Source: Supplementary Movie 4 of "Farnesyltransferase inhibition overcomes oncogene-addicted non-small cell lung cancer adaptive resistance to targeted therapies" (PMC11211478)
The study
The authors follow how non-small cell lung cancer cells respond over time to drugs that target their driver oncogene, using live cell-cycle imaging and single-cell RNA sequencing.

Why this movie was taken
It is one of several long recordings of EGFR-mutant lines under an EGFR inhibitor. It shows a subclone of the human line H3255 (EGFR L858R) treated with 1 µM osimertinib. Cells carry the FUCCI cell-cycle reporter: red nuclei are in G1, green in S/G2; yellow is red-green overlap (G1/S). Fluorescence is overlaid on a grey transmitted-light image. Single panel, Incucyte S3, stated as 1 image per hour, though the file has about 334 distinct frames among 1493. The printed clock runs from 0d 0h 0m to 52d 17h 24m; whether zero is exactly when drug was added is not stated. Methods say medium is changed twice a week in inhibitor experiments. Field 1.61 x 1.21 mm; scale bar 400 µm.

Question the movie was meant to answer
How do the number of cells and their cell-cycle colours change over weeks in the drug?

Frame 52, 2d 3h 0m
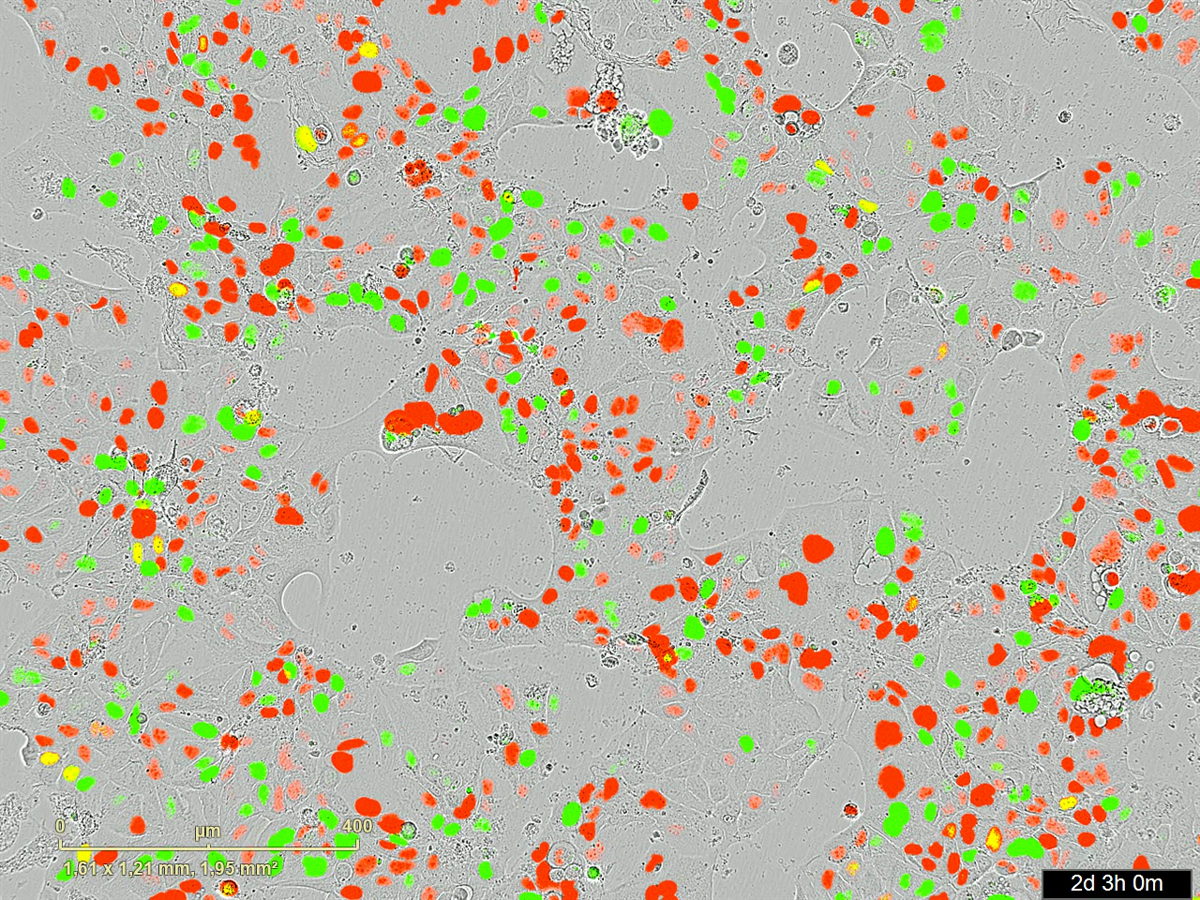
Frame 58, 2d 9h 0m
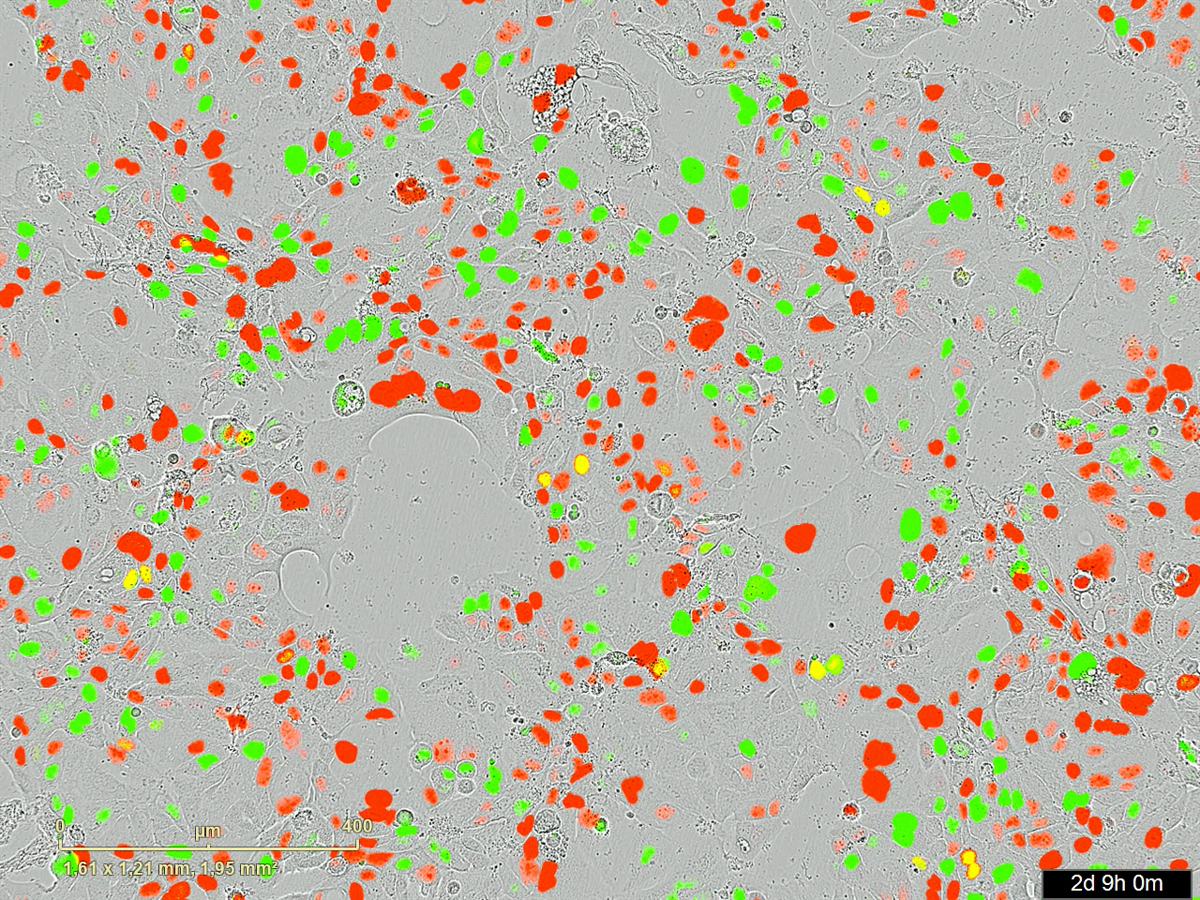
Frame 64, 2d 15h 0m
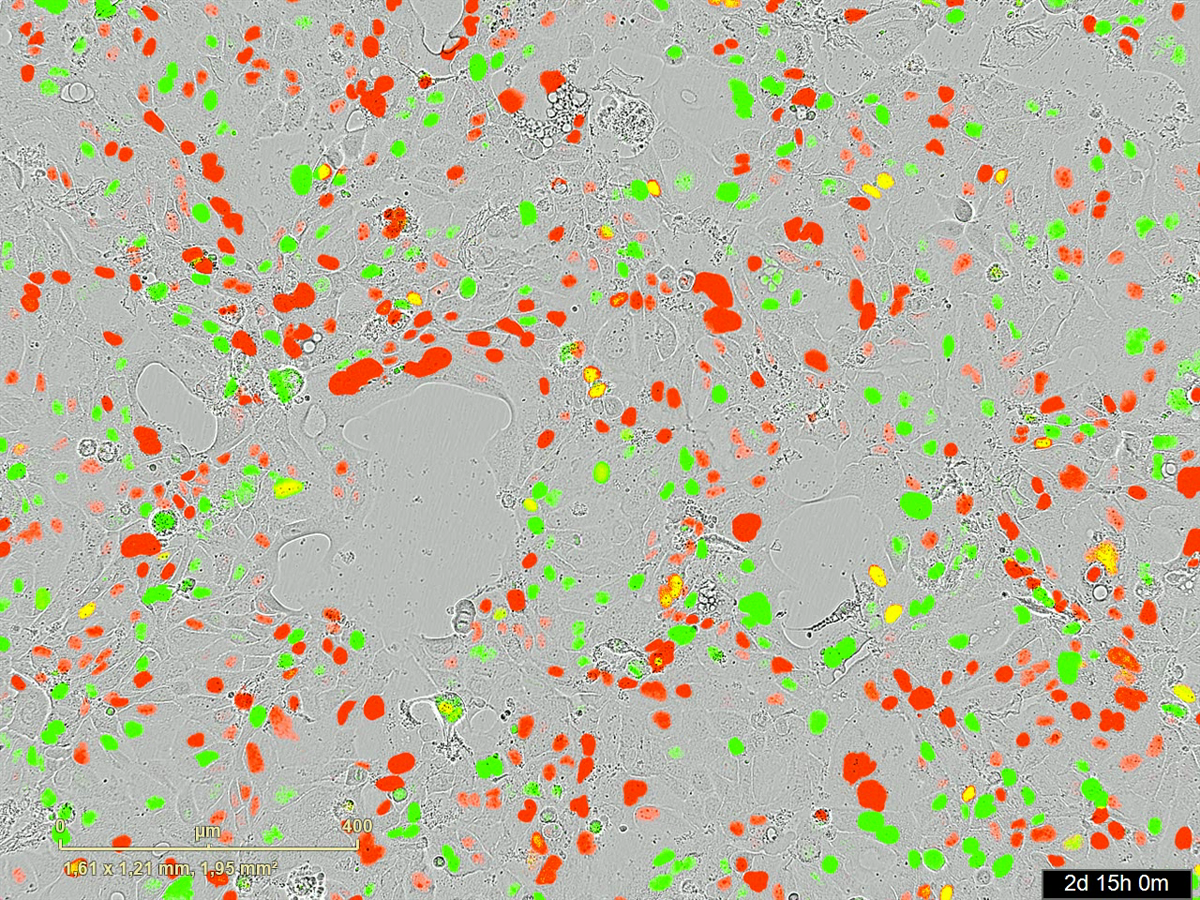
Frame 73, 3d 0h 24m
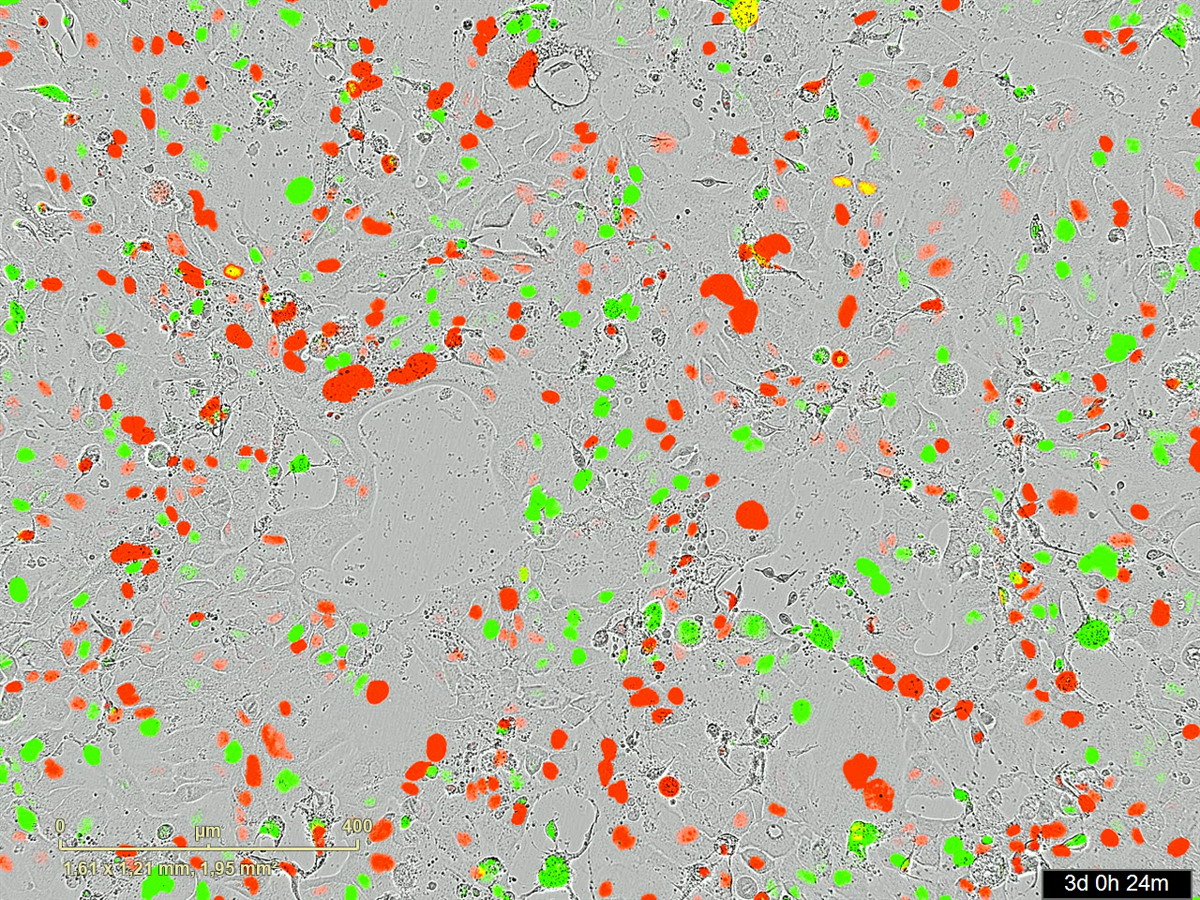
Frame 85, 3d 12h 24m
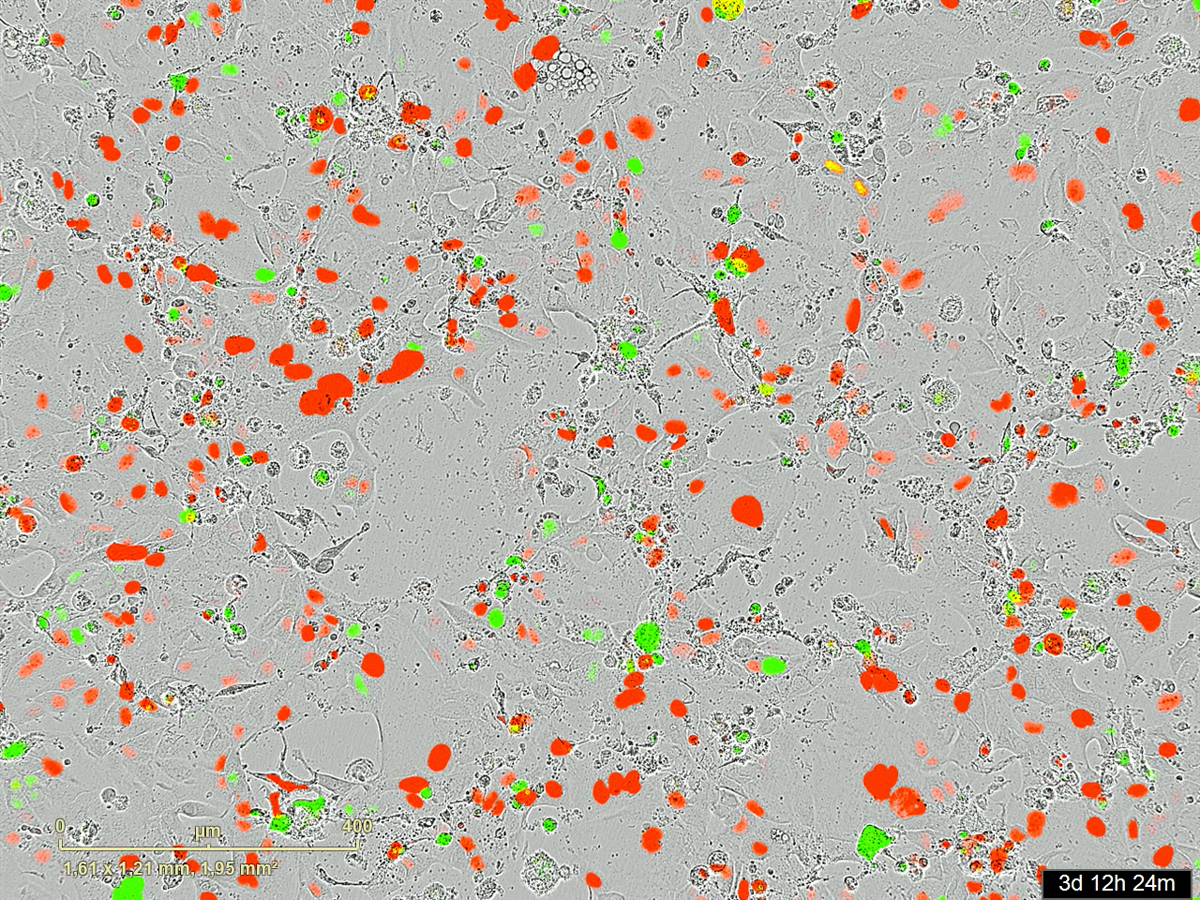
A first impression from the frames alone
The clock slips by 24 minutes just as mass death begins, probably marking drug addition. Seen: labelled clock times end in 0 minutes up to 2d 15h, and in 24 minutes from 3d 0h 24m onward, including after the later apparent medium exchanges. This suggests that the scan schedule was restarted once within that window. S/G2 nuclei peak in the notes at about 66 h, and shrinking cells appear by 69 h. Inference: the plate was handled for drug addition around day 2.7, which would make the first days a pre-drug baseline and the visible death response very fast, within hours. The background does not say when drug was added.

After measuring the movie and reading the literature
Clock slip does not mark drug addition
The movie's clock does jump by 24 minutes near day 3, but cells were already dying by then, and the paper's own graph places drug addition about a day earlier, so the deaths become visible roughly a day after the drug and not within hours.

First, what could not be tested: there is no scan log, drug record or untreated well. Drug addition is inferred.

H3255 lung cancer cells depend on mutant EGFR, and blocking it should stop them in G1 and kill many. To say how fast, one must know when the drug went in. The first reader saw the printed clock slip by 24 minutes as mass death began and proposed that this marks drug addition, which would make death a matter of hours.

The slip is real: one in 498 kept frames, between frame 70 (2d 21h 0m) and frame 73 (3d 0h 24m). Green nuclei peak at 245 in frame 67 and fall to 62 by frame 88, while dark debris more than doubles.

The order of events is wrong for the proposal. Shrunken cells and a 40% rise in debris are present in frame 70, before the slip. The debris measure finds nine medium exchanges up to frame 640, one before the slip, eight after, none at it.

The exchange before the slip, at clock 1d 18h to 1d 21h, is the likely drug addition: debris halves and loose round cells vanish. Methods say inhibitors were added two to three days after seeding. Supplementary Figure 2A plots H3255 with osimertinib from about day -2. Five of five step drops in that curve match the movie's exchanges if treatment zero is clock 1.94 days (1.86-2.06); random step series do as well in 0.26% of trials. Zero at the slip misses by nearly a day.

Some measurements fit less well. The S/G2 minimum differs by about half a day between figure and movie. S/G2 share climbs from 30.5% to 42.8% after the proposed addition, as the figure also shows more weakly. The figure panel is headed 'parental', the movie 'subclone'. In PC9 the figure and movie agree on a two-day offset for the first two steps but on about one day for the next four, so the paper's axes are not perfect guides.

On balance death becomes visible about a day after drug in this one movie. That is ordinary: the paper's blots show p27 raised at 24 but not 4 hours of erlotinib, and H3255 death was measured at 16 to 24 hours of gefitinib (PMC2043013).

The reader was right that the opening days are a pre-drug baseline, which the paper already plots. The slip as drug mark, and death within hours, are not supported. The slip's cause stays open; the practical point is that this movie's clock runs about two days ahead of treatment time.

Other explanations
Drug added at the slip: about 4%. For: close in time to mass death. Against: debris is already up 40% and cells are shrinking at frame 70, before the slip; no wash; figure alignment fails by about 1 d.
Drug spiked in without a wash around frames 64-67, with death in hours: about 8%. For: such a spike leaves no wash mark; S/G2 share is still rising until then; 4 px field move at frame 67; PC9 shows the paper's axes can be a day off. Against: five-step alignment in H3255; pRb loss and p27 rise at 24 h but not 4 h of erlotinib.
Drug at clock zero: about 3%. For: movie legend says only 'treated'. Against: red and green counts grow and S/G2 stays 38-47% for 1.75 d; Methods; figure axis.
Clock change: schedule restart or export rounding cannot be separated.

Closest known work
PMC11211478 (source, opened): already plots an untreated baseline and the response with treatment at zero; does not mention the slip. Nothing biological is left as new.
PMC2043013 (opened passages): H3255 on 1 uM gefitinib, PARP at 5-18 h, death by Annexin V at 16-24 h. Same line and target, same one-day scale; different drug, no live cell-cycle imaging.
PMC2043012 (opened passages): apoptosis in H3255 and other EGFR-mutant lines after 48 h of 1 uM gefitinib with rapid BIM rise; endpoint assays.
Searches for live death timing gave nothing closer in the listed abstracts.

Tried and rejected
Plate displacement or debris loss at the slip: none, by a measure that finds 9 exchanges elsewhere. Minute slip in PC9: absent. Treatment zero at clock 0, 2.75 and 2.96 d: mean errors 0.89, 0.79 and 0.96 d. PC9 alignment as a second test of a two-day offset: came out mixed. Runs that gave no usable result: a check (no output), a check (library error). In the first draft I called the nine exchanges 'later' than the slip; one precedes it.

